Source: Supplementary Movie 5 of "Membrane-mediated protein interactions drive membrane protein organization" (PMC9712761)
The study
The authors use high-speed atomic force microscopy (HS-AFM) to film unlabelled, purified Escherichia coli water channel Aquaporin-Z (AqpZ, W14A mutant, normally a tetramer) in bilayers made from synthetic lipids of defined chain length. No cells are present. Packed two-dimensional AqpZ arrays are placed on mica, then lipid vesicles are added to form a continuous bilayer around them.

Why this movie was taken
It is the intermediate-magnification view of the arrays in a C18 (DOPC) bilayer, about 40 min after the bilayer became continuous. There is no fluorescence: the image is surface topography, presumably with brighter meaning higher. Neighbouring AqpZ in an array face opposite ways, and both faces protrude from the membrane. Two fields are shown side by side; plain black areas around them lie outside the scanned image, apparently from drift alignment. 1 frame per second, 0.33 nm per pixel, clock in seconds (0 to 147 s). Scale bar 20 nm.

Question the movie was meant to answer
What, if anything, happens over time to individual molecules in the arrays and at their edges, and does it depend on how many neighbours a molecule has?

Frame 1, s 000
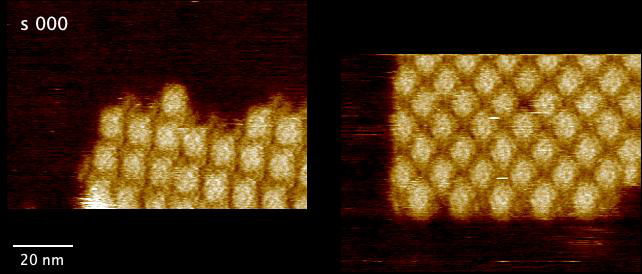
AqpZ is *E. coli*'s water channel: four subunits, each with its own pore, form a tetramer spanning the membrane. Water transport is not under test here. The purified tetramers sit in a DOPC bilayer, where a molecule's place in an array depends on its contacts with neighbours and on the energetic cost of any lipid deformation around it. If binding is reversible, tetramers should exchange between the array and the surrounding membrane, and those with few neighbours should leave most readily. The movie can test this by following individual edge and interior sites.

At the start, both fields hold ordered arrays bordering a lower, nearly featureless bilayer. The tall protrusions repeat about every 10 nm, which fits one tetramer face standing higher, with oppositely facing tetramers probably forming the lower material between them. The left array has a ragged margin: one tetramer projects beyond its row, beside a recess, so it has few neighbours. The right array is more regular, with a step at its lower corner and a small low spot inside that could be a missing down-facing tetramer. The open bilayer shows no resolved tetramers; any free ones probably diffuse too fast for one frame per second. One frame cannot yet show exchange.

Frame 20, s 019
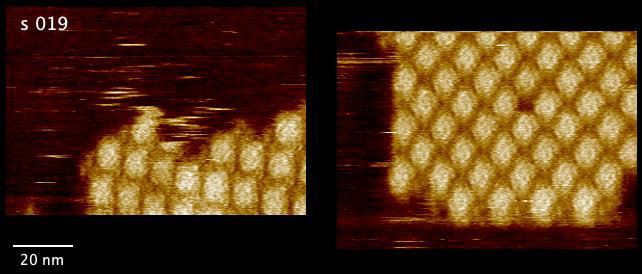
The AqpZ arrays are exchanging tetramers at their borders, losing more than they gain, while interior tall-facing tetramers stay put. In the left array, a tetramer bordering the recess leaves by 3 s, and the projecting one flagged earlier is gone by 4 s, when only streaks mark its site. The tetramer beneath it, newly exposed, is imaged as only half a molecule at 10 s, as if it moved mid-scan, and is gone by 11 s. One on the far side of the recess follows by 12 s. A single gain is visible: a tetramer docks above that far side at 8 s and is gone by 9 s. By 18 s another has left the lobe's outer shoulder, leaving its neighbour projecting, and by 19 s the right array has lost a corner tetramer.

Each loss probably removes contacts from adjacent molecules, so departures spread along the margin. Streaks in the recess at 13 and 19 s suggest tetramers binding and escaping faster than a scan, as expected for membrane proteins that diffuse too fast to be resolved at this frame rate [PMC6255864], although loosening by the tip cannot be excluded. The right array's small interior gap persists without spreading, as expected if well-surrounded neighbours are held firmly.

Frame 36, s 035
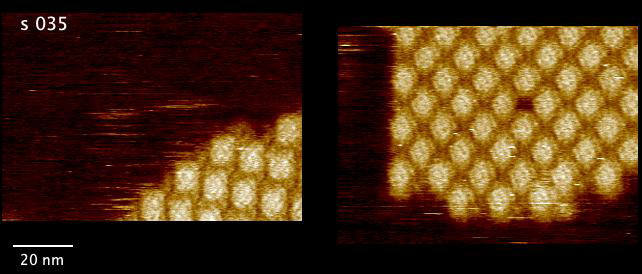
The left AqpZ array sheds its whole ragged lobe within about 8 s, then almost stops losing molecules. The projecting tetramer and those beside the recess are gone by 22 s, leaving a narrow column; its top tetramer is lost by 24 s and the remaining stump by 27 s. This fits a cascade in which each departure strips contacts from the next molecule. What remains is a straight, stepped-diagonal edge along a lattice direction, and its tall-facing tetramers hold through 35 s, probably because each keeps more neighbours.

Molecule-sized streaky patches in the open bilayer at 24 and 27 s, sparse by 35 s, are probably freed tetramers or small clusters diffusing away.

In the right array, the end tetramer of the lowest row is blurred by streaks at 22 s, seated at 24 s, and gone by 35 s, leaving lower material beside its neighbour. The tall-facing interior tetramers and the small gap are unchanged, again placing loss at poorly coordinated sites, although tip forces could help.

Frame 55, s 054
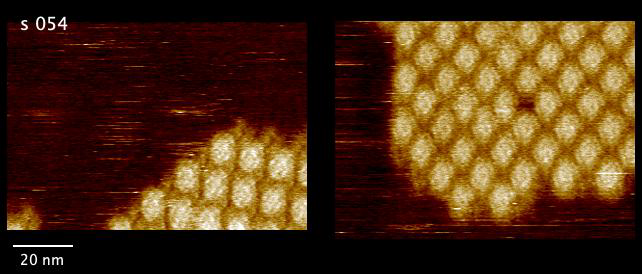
AqpZ tetramers keep leaving from exposed corners, more slowly than in the earlier collapse, and the left array now shows what looks like a failed attachment. At 38 s a streaky, tetramer-sized patch, with lower material beneath it, sits against the diagonal edge; by 39 s both are gone. A tetramer probably docked with too few contacts to stay, though the scan might have caught one drifting past.

The tall-facing tetramer projecting at the far end of that edge holds through 46 s and is gone by 47 s. A small lower protrusion was already present between it and its outermost tall neighbour; the loss leaves this one standing out, and a second shows beside it by 53 s. They are probably down-facing tetramers, the first exposed rather than newly bound, so removing a tall-facing molecule need not remove its lower partner.

In the right array, the lowest row loses its end tetramer by 41 s, and the side corner loses one by 51 s. Tall-facing interior tetramers and the small gap persist, so coordination still predicts residence.

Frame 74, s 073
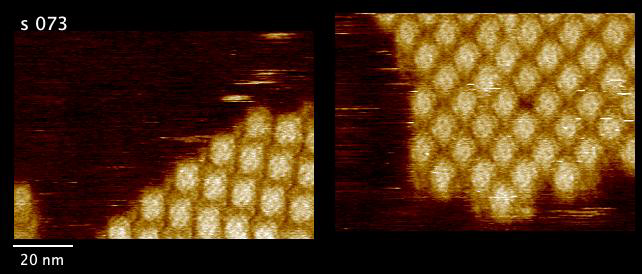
AqpZ assembly now shows itself to be reversible: the left array regains tetramers, while the right array mostly sheds them and holds new arrivals only briefly. A tall-facing tetramer docks above the left array's outer row by 65 s, and at 73 s a second fills the site beside it, extending the straight diagonal edge. The first newcomer may have provided extra contacts for the second, the reverse of the earlier loss cascade, but one pair cannot show that binding is cooperative. A separate patch farther along the membrane also gains a tetramer by 64 s, still there at 73 s. Streaks against the diagonal edge at 67 and 70 s are probably failed encounters.

In the right array, one side tetramer and one of the lowest pair are gone by 56 s, another side tetramer by 66 s and the end of a lower row by 72 s. At 69 s two tetramers are clearly seated, one back at the side site emptied at 66 s and one at a lower corner site emptied early in the movie; both are gone by 70 s. Vacant sites are therefore revisited, but a molecule with few neighbours may stay only about a second. Interior tall-facing tetramers stay put; a bright patch, probably adsorbed material, crosses the small gap around 60 s, and the gap is visible again afterwards.

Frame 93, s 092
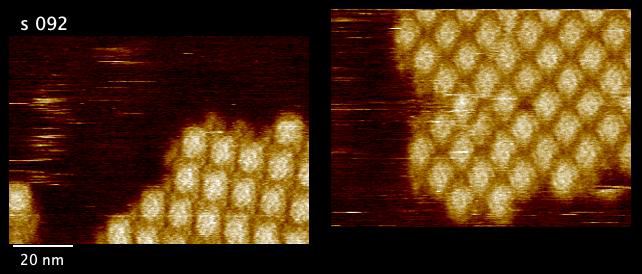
The AqpZ borders are now close to balanced, with gains and losses in both arrays and bound tetramers staying from seconds to longer. In the left array, the second tetramer that docked at 73 s is gone by 75 s while its partner stays, so the extra neighbour did not hold it. Streaks near a corner at 82 s precede a tall-facing tetramer seated there by 86 s, extending its row and holding to 92 s.

The right array gains one at the end of a lower row by 81 s, but it is gone by 92 s. Beside the lone projecting tetramer, a lower, blurred molecule appears by 83 s, turns streaky at 86 s and is firmly imaged as a tall-facing tetramer from 87 s, so one probably docked loosely before it settled.

A side tetramer is reduced to streaks at 86 s and gone by 87 s, opening a notch. Tetramers around it look streaky, sharpen by 89 s and blur again by 92 s, perhaps because lost contacts let them move without detaching, though tip contact could contribute. Deeper tetramers persist, and so does the small gap, though it looks shallower than before.

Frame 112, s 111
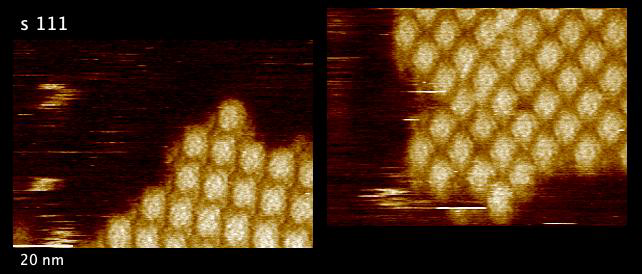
AqpZ tetramers keep binding and leaving at the borders, and their residence at exposed sites ranges from one scan to tens of seconds. In the left array, a tall-facing tetramer docks on the outermost row at 95 s, beside a half-imaged patch that is gone by 96 s. The site is empty at 101 s, streaked at 102 s and filled again from 103 through 111 s, so the molecule left and it or another bound within two scans. A second tetramer seats against the diagonal edge at 96 s and is gone by 98 s. The tetramer that had docked above the outer row by 65 s leaves by 96 s, a stay of about half a minute, whereas the corner tetramer gained at 86 s is still there. The separate patch that gained a tetramer at 64 s loses its tall part by 109 s, when streaks nearby may be its freed molecules; its other neighbours lie out of view.

In the right array, the tetramer at the end of a lower row, whose outer tall neighbour had already gone by 92 s, is reduced to a streaky remnant at 108 s and gone by 109 s. The lower material beside it, probably a down-facing partner, vanishes with it. One of the lowest pair goes by 111 s. Deeper tetramers outlast brief bright patches across them, probably adsorbed material, consistent with stronger hold by more neighbours.

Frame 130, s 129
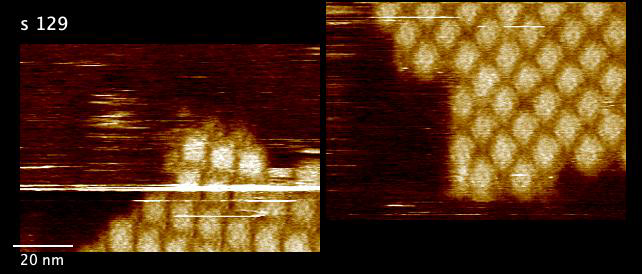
The right AqpZ array loses a whole strip of its side, from poorly coordinated sites inward. The projecting tetramer at its lowest row is gone by 112 s and a side tetramer by 119 s. At 120 s a streaky patch flares beside the newly exposed corner, probably molecules binding and escaping within a scan; it leaves no stable gain. The tetramer at the notch leaves by 125 s, then another side tetramer and the lowest-row corner by 128 s, leaving a straighter edge. This resembles the left array's earlier cascade: each departure probably exposes the next molecule. Growth goes on meanwhile: at the far end of the same side a tetramer seats by 122 s and stays. Deeper tall-facing tetramers remain. The small interior gap becomes so shallow that it is hard to tell from filled sites, either because a molecule is entering it or because the tip no longer reaches in as well.

In the left array, a tetramer seats on the far shoulder at 119 s and is gone by 124 s. The projecting tip tetramer, despite few neighbours, holds from 103 through 127 s and is gone by 128 s, so coordination probably sets the odds of leaving rather than a fixed lifetime. At 129 s a scan disturbance crosses the shoulder behind it, where two tall-facing tetramers are no longer clearly imaged.

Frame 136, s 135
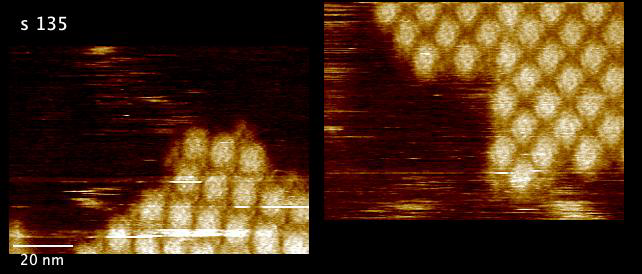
A whole outer strip of the right AqpZ array detaches almost at once. It is intact at 132 s; by 133 s about five tall-facing tetramers along that side are missing, presumably with the down-facing ones between them. This is far faster than the preceding one-by-one losses. Either the strip came off as a unit or a cascade ran its length within one scan; the frame rate cannot separate these, and the tip could have helped. A streak-filled neighbouring membrane at 133 and 134 s, with patches still there at 135 s, probably contains freed molecules. Formerly sheltered tetramers now form the edge and hold through 135 s. The single lowest tetramer also stays despite few neighbours.

The left array has lost two tall-facing tetramers from its far shoulder by 130 s, just after its tip, so the losses again run between neighbouring sites; the top row of three and the diagonal edge persist. One of the emptied shoulder sites, at the margin of the view, looks occupied at 133 and 134 s but is empty again by 135 s. Streaky patches beside the diagonal edge at 132 and 135 s do not become stable gains by 135 s. A structure at the opposite margin from 132 s may be a new attachment to the separate patch, but the view also shifted.

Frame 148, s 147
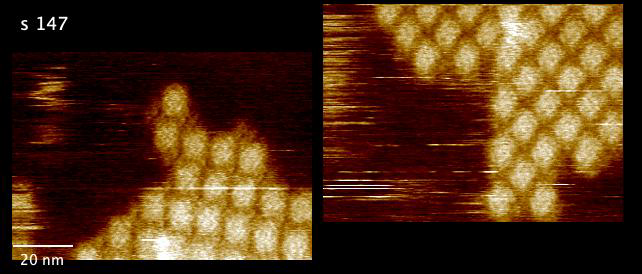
The AqpZ arrays are growing again: each gains a pair of tall-facing tetramers, one molecule at a time. In the right array, one docks below the lowest tetramer by 137 s. Streaks fill the neighbouring site at 139 s, and a second is seated there by 141 s. In the left array, one tetramer extends the top row at 140 s, with only a small lower protrusion beyond it; by 141 s a second tall-facing one sits beyond. Successive binding therefore fits better than arrival as a preformed tall-facing pair, with a down-facing molecule probably linking the two. All four remain at 147 s, when the separate patch also shows a streaky new molecule.

In both pairs the second newcomer binds within about 4 s of the first, as expected if a bound molecule makes the next site stickier, but two pairs are too few to establish cooperativity. Interior tetramers persist, reappearing beneath passing bright patches that are probably adsorbed material. The right array's small interior gap can no longer be told from filled sites. Overall, exchange concentrates at poorly coordinated borders, consistent with neighbours lengthening residence. The movie alone cannot show how much of that hold is membrane-mediated.

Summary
AqpZ tetramers in the DOPC bilayer form ordered arrays that remain in reversible exchange with the surrounding membrane. At 0 s the left array has a ragged margin and the right array is more regular. The left array sheds its exposed lobe by 26 s, then settles into a stepped diagonal edge. Both arrays keep losing border tetramers, but binding is visible throughout: one seats for a single scan at 8 s, the left array gains tetramers at 65 and 73 s (the first stays about 30 s, the second is gone by 75 s), two seat for one scan in the right array at 69 s, and both arrays gain and lose through 111 s. The right array loses side tetramers between 112 and 128 s while gaining one farther along that side at 122 s, then loses a strip of about five tall-facing ones between 132 and 133 s. Each array then gains a pair by 141 s, still present at 147 s. Sheltered tall-facing tetramers nearly always stay until their outer neighbours go. Contacts between neighbours and the cost of deforming the lipid around them probably provide the hold, which this movie cannot separate. The two fields drift independently and are probably separate recordings, so events at the same clock time need not be related.

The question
The movie answers this largely. Individual tetramers leave and join array edges: compare 0 with 26–35 s for loss, 64–73 s for gain then 75 s for loss, and 132–133 with 141–147 s for collapse then growth. Dependence on neighbours is strong. Counting only sites whose neighbours are in view, a tall-facing tetramer leaves with a chance of roughly 5% per second with one tall-facing neighbour, 2% with two, 0.6% with three and under 0.1% with four. About 6, 24, 5 and 2 losses lie behind these values; both losses with four neighbours fell in scans where several adjacent molecules went together. A few losses may be scan artefacts, and a cascade's losses are not independent, so the order is firmer than the numbers. Exceptions, such as the left array's projecting tip holding from 103 to 127 s, suggest that neighbours set the odds of leaving. Down-facing tetramers are hard to follow, one-second frames miss brief binding, and tip forces may assist detachment.

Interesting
First, losses come in bursts and often leave straight lattice edges (18–26 s, 112–133 s). Breaking one contact may destabilise a row, or strips may leave as units. I am fairly confident of the bursts, not of the mechanism. Faster line scans along an edge, repeated at different tip forces, would help.

Second, the right array's small interior gap is clear for about the first minute, grows gradually shallower, and cannot be told from filled sites by about 138 s. It is probably a missing down-facing tetramer. It may have been filled, at first only part of the time, but no single filling step is seen, and a blunting tip that reaches less deeply would look similar. Confidence in a vacancy is moderate, in its filling low. Repeated imaging of several vacancies with a fresh tip would separate these.

Third, some border sites turn streaky and later sharpen (83–87 s, and 139–141 s at a site being filled), suggesting a loosely bound state. The left tip site is different: it is empty at 101 s and refilled by 103 s, so fast replacement also happens. Confidence is low, since tip contact fits too. Fixed-line or point height recordings at edge sites could distinguish loosening from replacement.

